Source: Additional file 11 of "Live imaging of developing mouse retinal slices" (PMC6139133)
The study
The authors develop a way to culture 200 µm slices of early postnatal mouse retina in agarose and film them in cross-section on an inverted confocal microscope. They test it on dividing retinal progenitor cells and on young neurons.

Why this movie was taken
It is one of several movies testing whether the method can follow neurons that have stopped dividing, here horizontal cells. The slice is from a postnatal day 2 (P2) Cx57-iCre; Rosa26R-mTmG mouse, with no treatment. Horizontal cells carry membrane-bound eGFP (green), which outlines the cell body and its neurites. Other cells carry membrane tdTomato, which is not evident in the frames checked. Single panel; Z-stacks of 22 images (23.2 µm thick), one every 10 min, stated to cover 1240 min. Scale bar 20 µm. A clock is printed at upper right; the last frame checked again reads 0 min, so rely on the clock rather than the frame number. The small square outline below the image is not tissue.

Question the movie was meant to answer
What do the cell bodies and the neurites of horizontal cells do over time, and how do the neurites of neighbouring cells relate to each other?

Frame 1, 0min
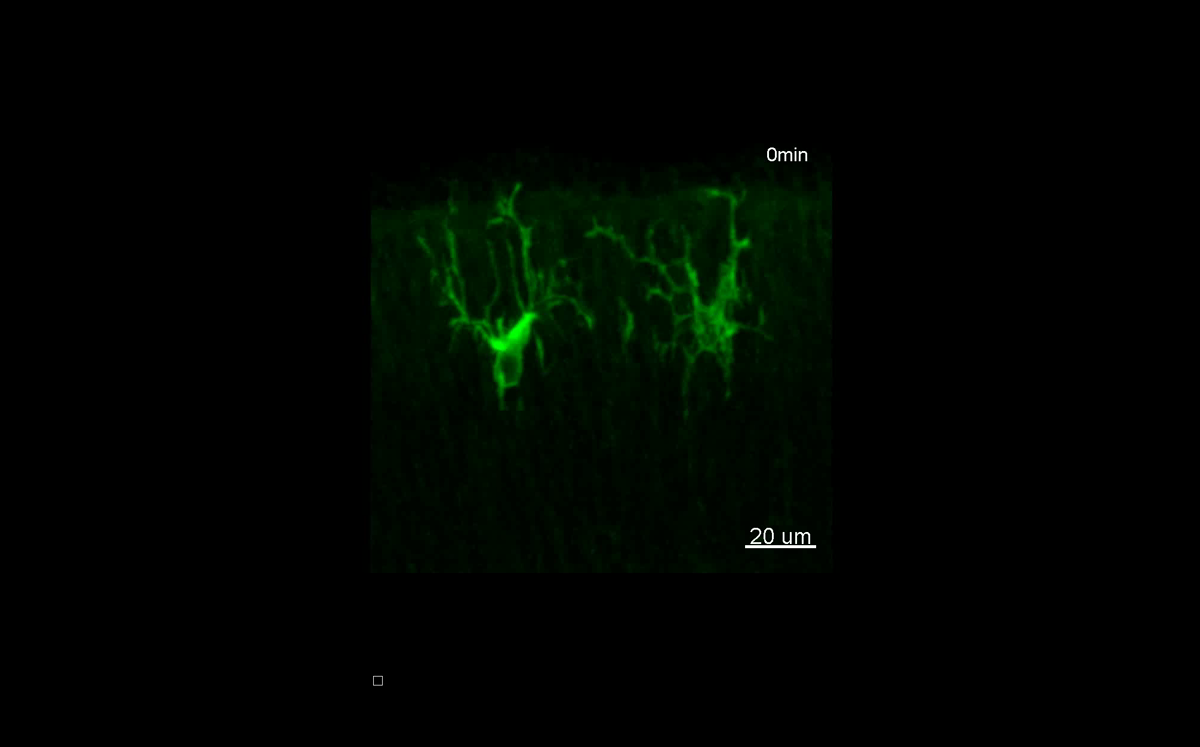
These are young horizontal cells, the inhibitory interneurons that will link photoreceptor terminals laterally in the outer plexiform layer. At P2 that layer is barely formed. From other work in mouse, horizontal cells are postmitotic by now and send transient vertical neurites among the newborn photoreceptors and remaining progenitors. Contacts between like neighbours are thought to confine these neurites to separate columns, helping to space the cells before lateral arbors replace them. Cx57-iCre has switched these cells to membrane eGFP, so the label traces the plasma membrane and fine branches, while the unlabelled neighbours stay dark.

Two labelled arbors lie about 60 µm apart, both in this exploratory, mainly vertical state. One cell has a clear soma, with membrane around a dark interior, and several neurites climbing toward the nearby tissue margin, presumably the apical surface. The other is a meshwork with no clear soma outline, perhaps because its membrane wraps around unlabelled cells. It also sends branches apically, and both have shorter basal processes. Side branches from each extend into the space between, but I see no clear contact, and a projected stack could not prove one. An isolated labelled fragment there has no visible parent. The movie will test whether somata move and whether facing neurites advance, retract or avoid each other.

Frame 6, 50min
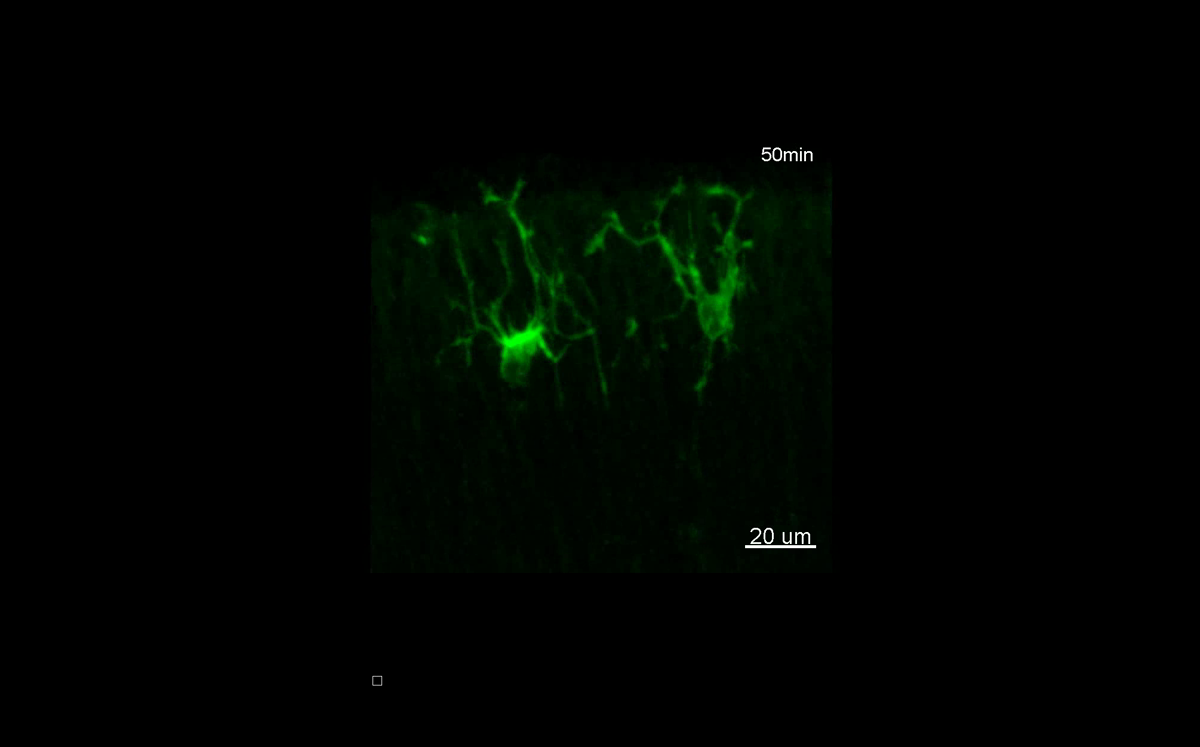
Both horizontal cells are rebuilding their arbors while their somata stay nearly in place, so exploration here is done by neurites rather than by cell migration. The better outlined cell sends a side branch basally on the flank facing its neighbour, its tip reaching roughly 18 µm deeper, and a second branch beside the soma lengthens and bends toward it; these may be sibling neurites crossing or only overlapping in projection. Its outermost apical neurite meanwhile thins and breaks up. Just beyond it near the margin, a faint rounded outline with one bright spot appears from about 20 to 50 min, probably the body of another labelled cell rather than a remnant of that neurite.

The neighbour prunes most of its fine side branches and strengthens one long neurite, which thickens, sprouts a twig to the apical margin and turns its broadened tip basally. Such selective stabilisation probably reflects cytoskeletal consolidation, though drift in depth could mimic some gains and losses. Its soma is now a rounded outline, so the earlier meshwork was probably this cell's own body and branches rather than wrapped neighbours. Contact between the two cells is still not evident.

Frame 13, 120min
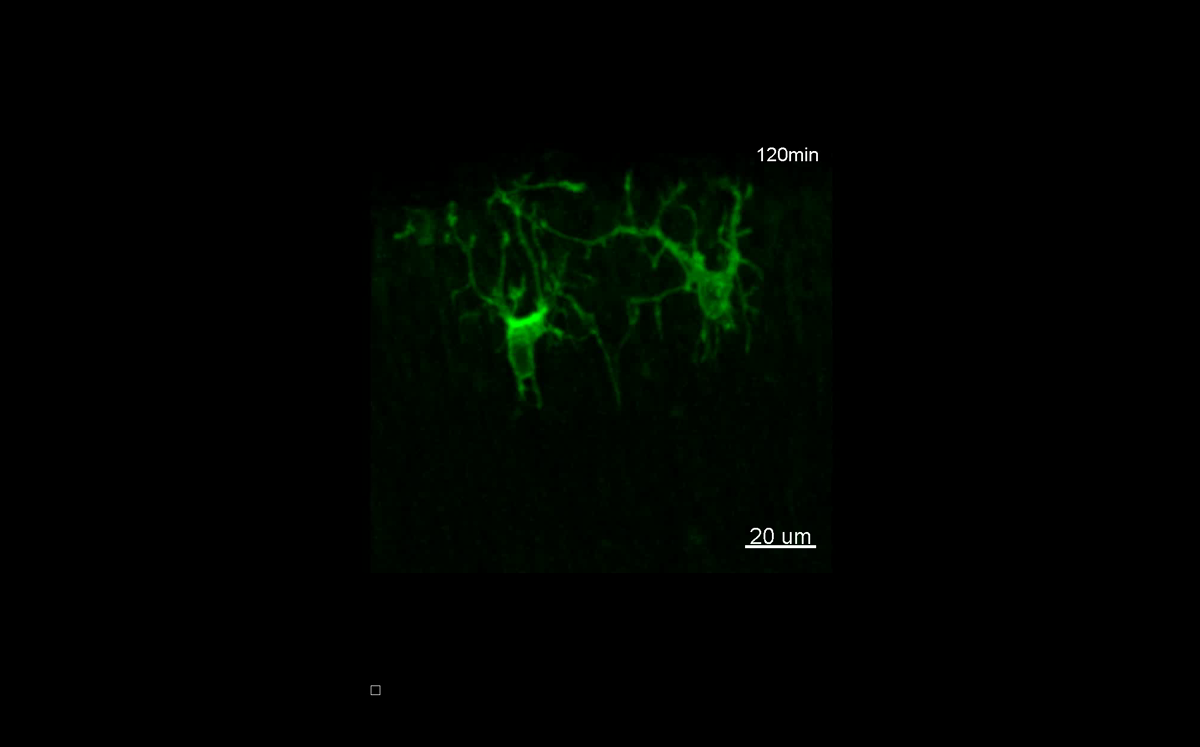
The facing neurites have now bridged the gap between the two cells. The neighbour's long neurite gives up its basally turned tip, reaches the first cell's arbor by about 70 to 80 min, then straightens and shifts apically. By 100 min it meets or overlaps that cell's apical neurite, and it stays there through 120 min. Immediate repulsion is therefore not evident, although the projection cannot prove membrane contact. If real, this is probably homotypic sampling, perhaps before any retraction.

A second, deeper chain forms as well. The formerly isolated fragment grows a basal shaft that meets the first cell's deep side branch in a V by about 90 min, and the neighbour's lower side branch lengthens to reach the fragment by 110 to 120 min. A fine strand then appears continuous from one cell to the other, so the fragment could belong to either. Near the margin, the first cell extends a club-tipped branch toward its neighbour.

Both cells also remodel basally, the first elongating its soma and gaining a forked process, the neighbour replacing one process with several shorter ones. The rounded body beyond the first cell sprouts a short process directed away from it. Both main somata lie about 5 µm more apically, too similar a shift to exclude tissue drift.

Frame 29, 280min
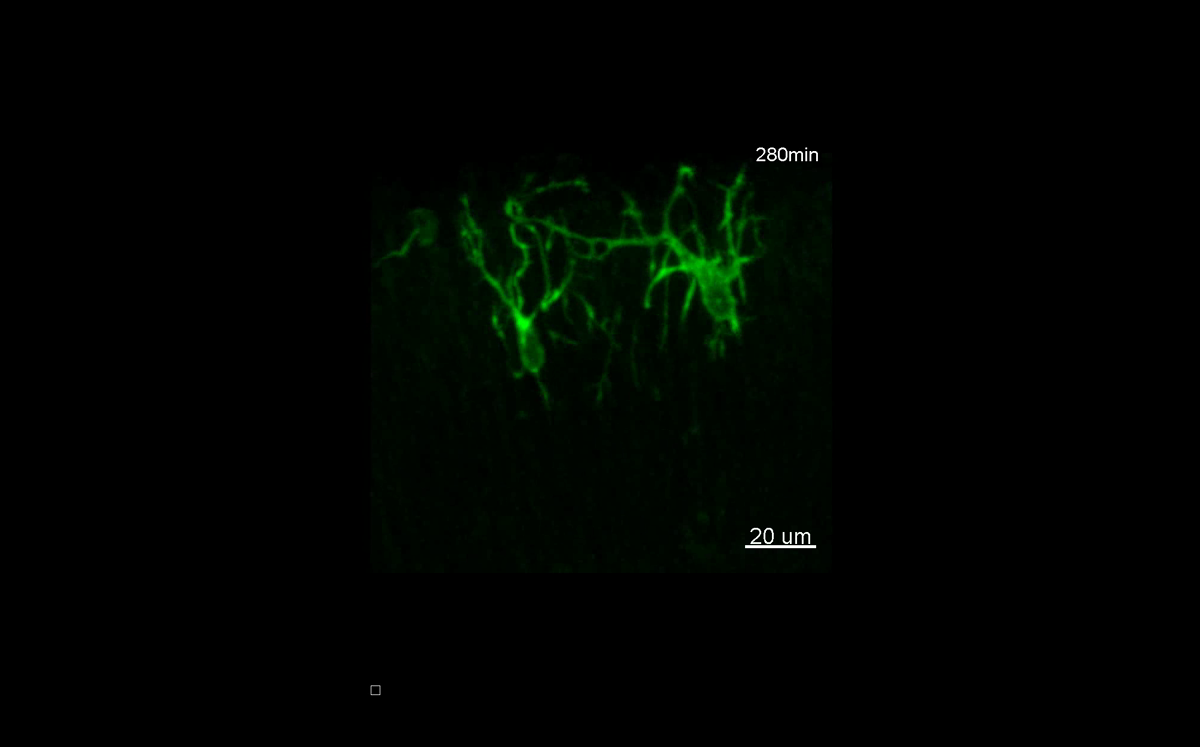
The apical link between the two horizontal cells is being consolidated: the neighbour's long neurite keeps its apparent contact with the first cell's apical arbor for the whole 160 min, thickening and straightening from an arched path into a nearly taut one. Straightening probably reflects tension between attachment points, though continued growth of the shaft's cytoskeleton could also do it. Prompt contact-triggered retraction is therefore not seen at this site, although the projection still cannot prove membrane contact.

The deeper chain is less stable. It is interrupted by about 180 min, appears joined again at 190 min, and then separates as the neighbour's lower branch withdraws into a short, thick process curving basally, leaving a gap of roughly 9 µm by 280 min. The first cell's deep side branch forks on its own side of that gap, then fades. This could be withdrawal after contact, or simply pruning of a thin branch.

The neighbour also extends a branch away from the first cell that is largely lost by 280 min. The first cell's apical club-tipped branch stalls and thins, while a thicker branch from its apical pole climbs toward the bridge. Its broad apical pole narrows into a tapered stalk, but both main somata stay within a few micrometres. The rounded body beyond it extends its process out of view by about 190 min, then shortens it.

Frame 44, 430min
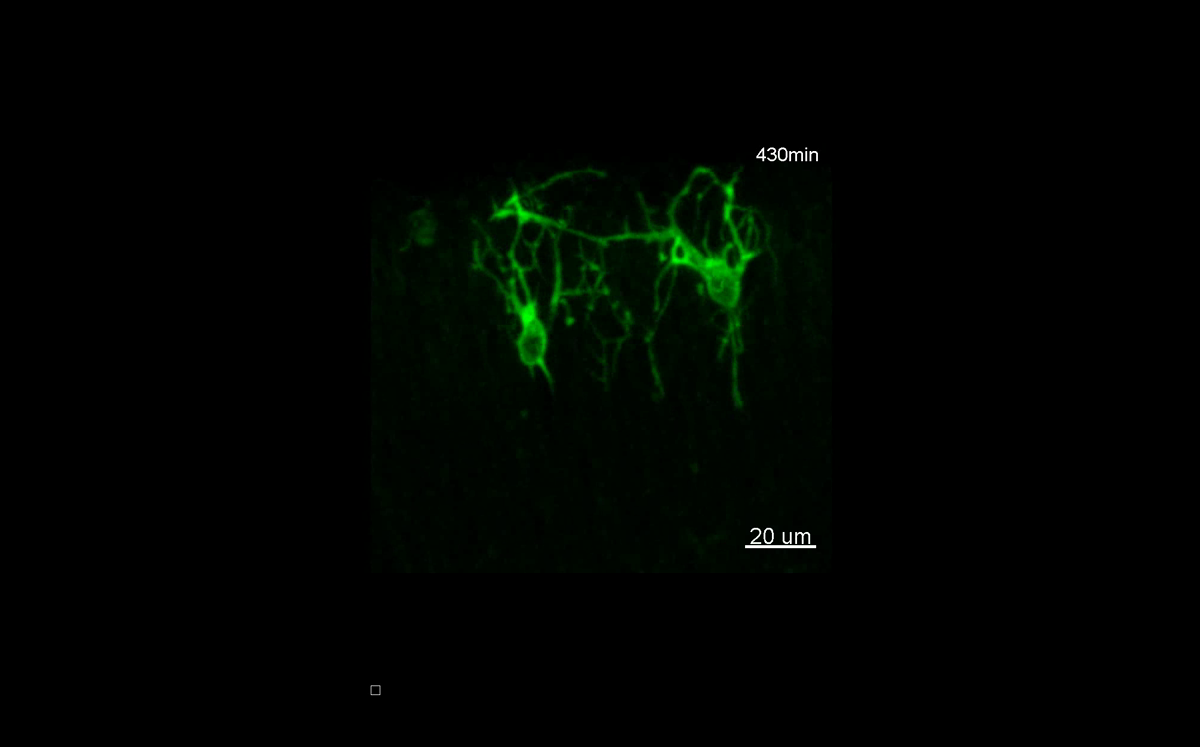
The two horizontal cells keep the apical bridge while reorganising around it: the neighbour's long neurite stays engaged with the first cell's apical arbor, loses its small loops, and straightens into a smooth shaft. A bright, broadened foot builds at its far end after about 380 min. Local membrane accumulation is likely, though projection cannot say which cell owns it.

A deep link also forms again. A hooked shaft appears by 400 min at the end of the fine twigs beside the first cell, and at 410 min a thin branch from the neighbour reaches it, so that a strand spans the gap. By 430 min the shaft runs about 15 µm basally in line with the neighbour's branch, while its join to the twigs is faint; which cell owns it is unclear.

The first cell thins and shortens its outer apical neurites, and a thick inner shaft beside it reaches the bridge, with a side branch that overlaps fine twigs below. This bias toward the neighbour fits selective stabilisation near contact, which the movie cannot prove.

The neighbour's soma rounds up as its basal pole withdraws several micrometres apically. It nevertheless sends out a basal process that grows fast until about 360 min, then shortens slightly, so body and process move independently. Its two main apical neurites arch together by 430 min, so sister branches show no evident avoidance.

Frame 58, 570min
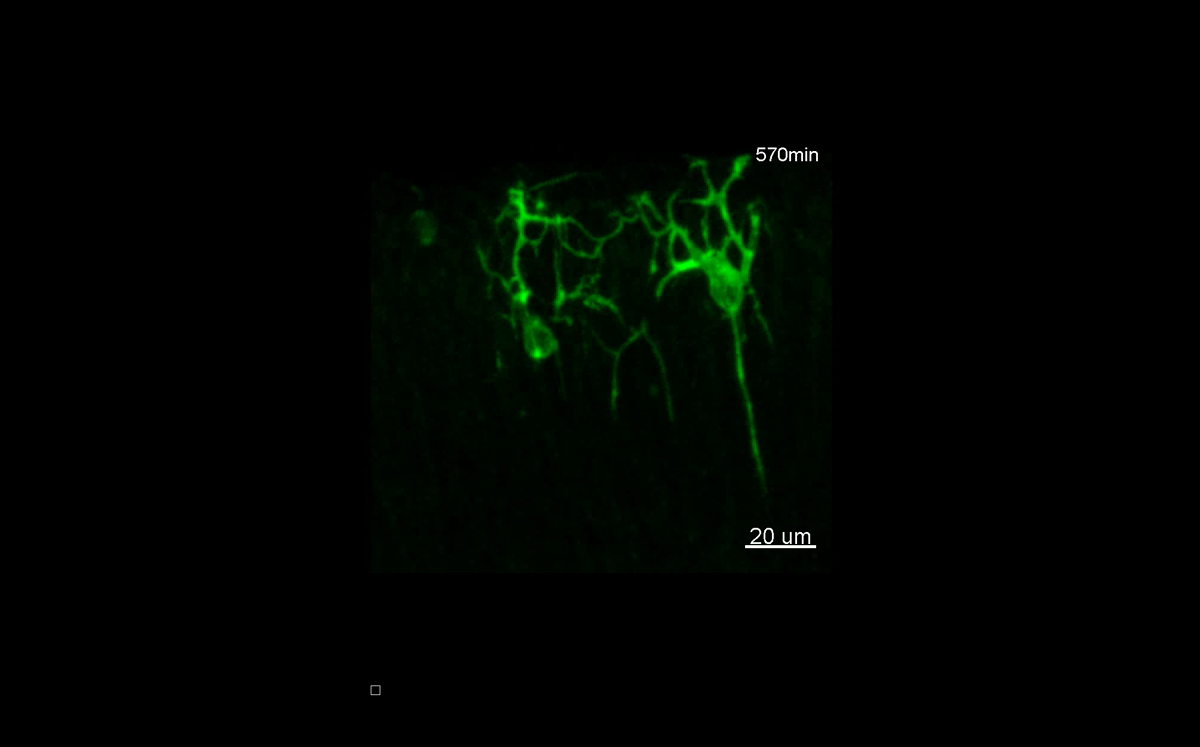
The two horizontal cells are relaxing their connection while the neighbour turns to basal growth. The taut bridge kinks by 480 min, then sags, and by 570 min is thin and tortuous though nearly continuous. This suggests lost tension and weakening, so the earlier consolidation was not lasting; late withdrawal is possible, but no break is clear.

The neighbour extends its basal process about 25 µm, fastest between 450 and 480 min, as a smooth shaft while its soma stays nearly in place. Microtubule-supported growth is likely. Its arched apical sisters separate, and the branches end in broadened tips at the margin.

The first cell gathers its paired apical neurites into one stalk and loses its basal processes. Its soma rounds, with a faint neck; rearrangement, stress or a depth shift could explain this.

The deep shaft in the gap lengthens by a further 20 µm or so until about 510 min, in line with the neighbour's branch and nearly touching the fine loop beside the first cell. By about 520 min it loses visible continuity with the neighbour, and from 530 to 540 min it appears joined to that loop as a fork. Either it always belonged to the first cell's side and was only met by the neighbour, or the neighbour's branch broke or left focus.

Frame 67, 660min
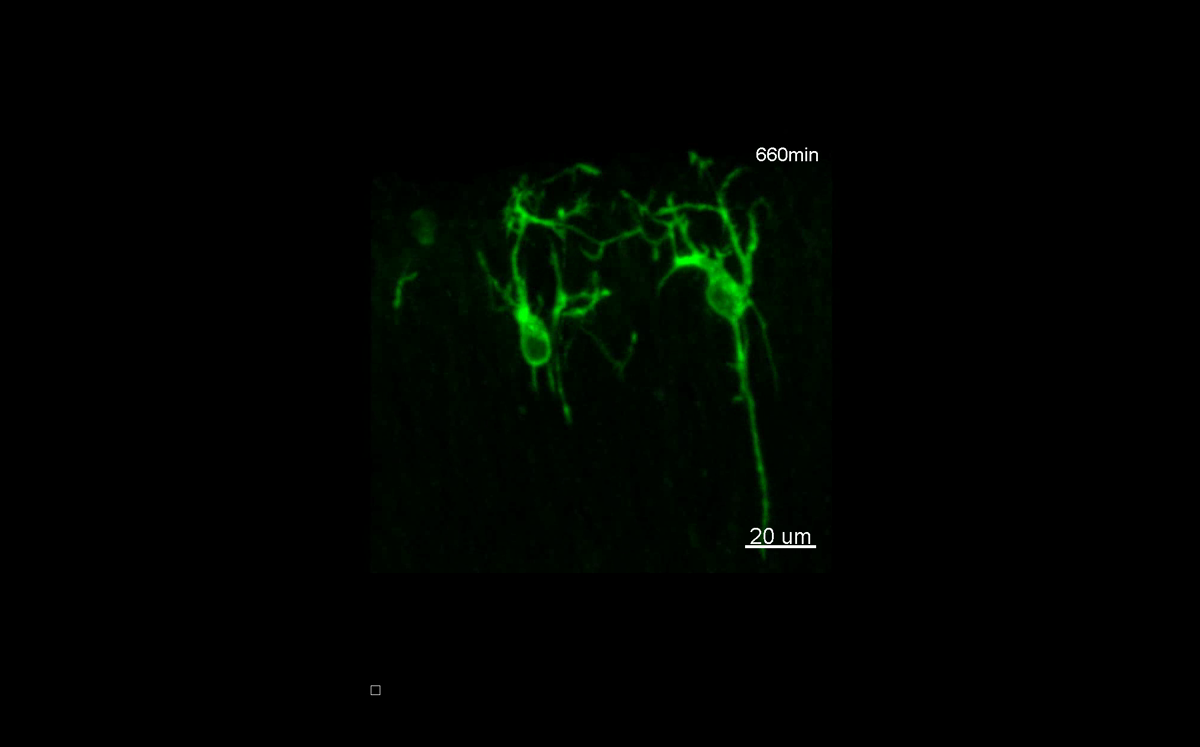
The two horizontal cells keep their bridge and rebuild around it: the sagging strand draws out into a shallower bend by 660 min, still apparently continuous, so the expected withdrawal has not happened. Partial re-tensioning or uptake of slack membrane would both fit.

The first cell recovers a clear soma outline and a thick apical neck after dimming around 600 min, and it regrows basal processes from about 620 min. Its earlier rounding was therefore probably reversible remodelling or a depth shift rather than decline. It also fans out its apical tuft and thickens the branch along the margin.

The deep forked process is pruned rather than lost: its longer arm still extends at 600 min, separates near the fork by 620 min and fades, while the other arm shortens. A V-shaped piece with a bright tip facing the neighbour remains at 660 min.

The neighbour lengthens its basal process another 20 µm or so, mostly by 640 min, almost to the edge of the imaged field, and late on sprouts short side twigs there. Apically, it thins a broadened tip but extends a side branch toward the first cell, over its own neurites, again without evident self-avoidance. Beyond the first cell, a short bright neurite appears from about 600 min just basal to the rounded body and reaches roughly 10 µm by 650 min, by growth or by entering the imaged depth.

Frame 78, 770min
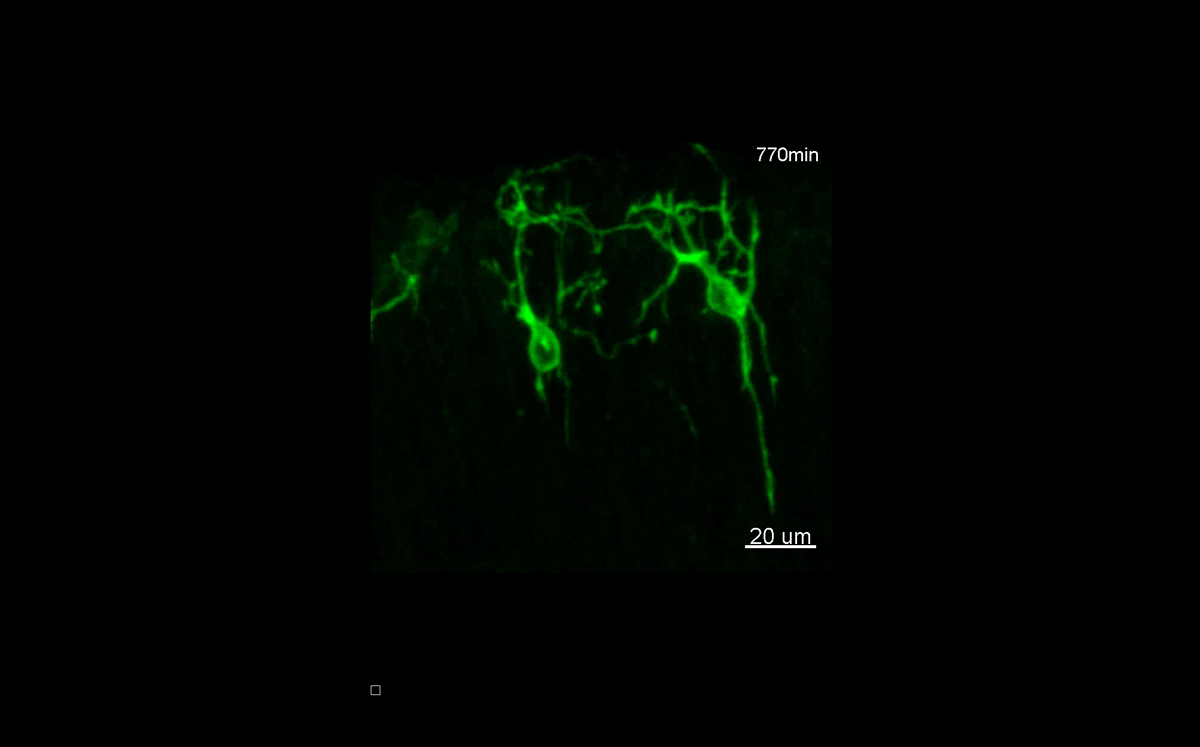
The two horizontal cells are shifting emphasis from deep exploration to lateral branching. The neighbour withdraws its long basal process by about 13 µm, mostly before 700 min, after which the tip holds, so that growth was exploratory.

Apically, the neighbour extends its side branch toward the first cell and crowds it with twigs, while ladder-like twigs appear between its own neurites. The bridge persists, slackening briefly around 730 to 750 min before flattening, which probably reflects fluctuating tension.

The neighbour's lower branch grows down to the deep process, meets it faintly at 680 to 690 min, and forms a clear, apparently continuous strand with it at 710 min. By 720 min they have parted by about 5 µm: the lower branch is shorter and forked, and the deep process ends in a bulbous tip. The branch then regrows to within about 5 µm by 770 min. Contact followed by rapid withdrawal would fit brief homotypic repulsion, but a strand under tension that snaps, or overlap in projection, would look the same.

Beyond the first cell, the neurite below the rounded body branches and lengthens, and a fainter second body outline develops around it, probably a third horizontal cell, although drift into the imaged volume could contribute. Bright spots of label also appear inside the first cell's soma from about 720 to 750 min, perhaps internalised membrane.

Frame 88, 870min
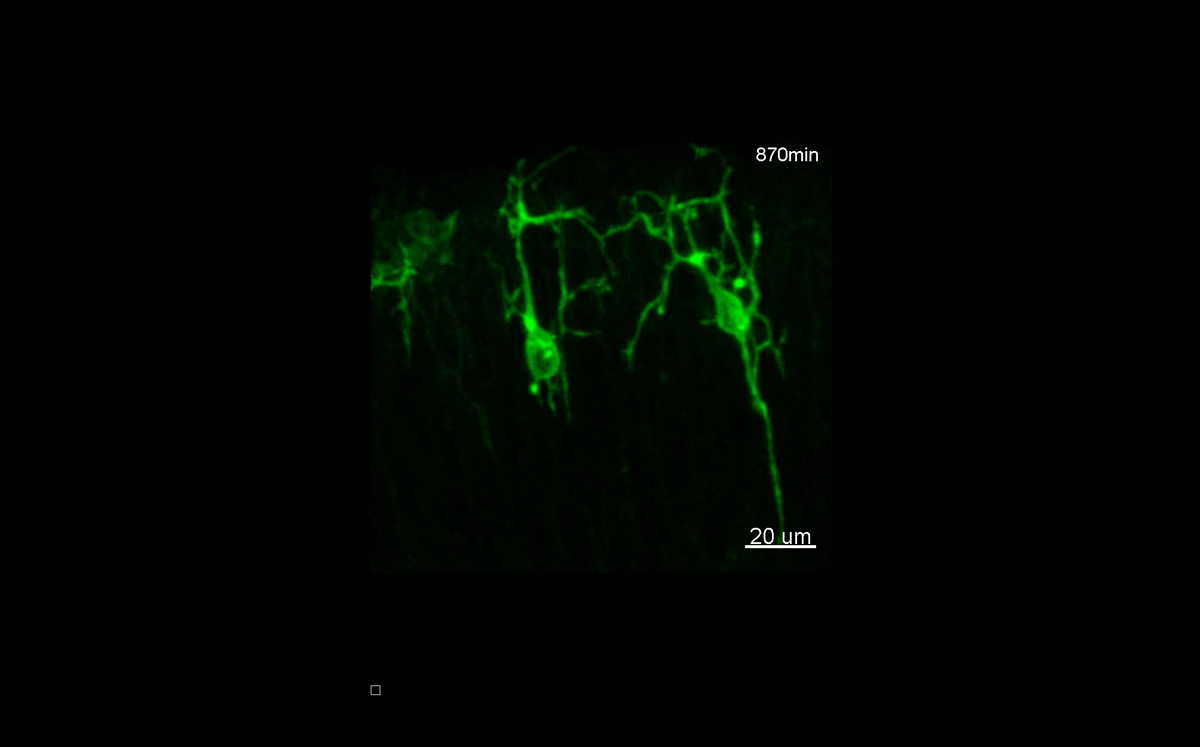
The horizontal cells are testing the deep link again, and it again fails quickly. The neighbour's lower branch touches or overlaps the deep process beside the first cell at 780 min, is apart from it again by 790 min, then grows back and by 840 to 850 min forms an apparently continuous strand with it, while the process's bulbous tip is left as a fragment and then lost. By 870 min the strand has parted: the deep process is a short stub, and the neighbour's branch turns basally, some 10 µm away. Repeated meeting and parting at one site makes homotypic repulsion a real candidate, although a severed or tugged neurite, or mere overlap in projection, would look similar.

The apical bridge survives, now bent into a V with a lengthening basal twig at its vertex, so neurite pairs evidently differ in stability. The neighbour's basal process resumes slow growth, by about 7 µm, partly because its soma shifts basally. The presumed third cell shows a clearer body and new basal processes, though drift into the volume could contribute.

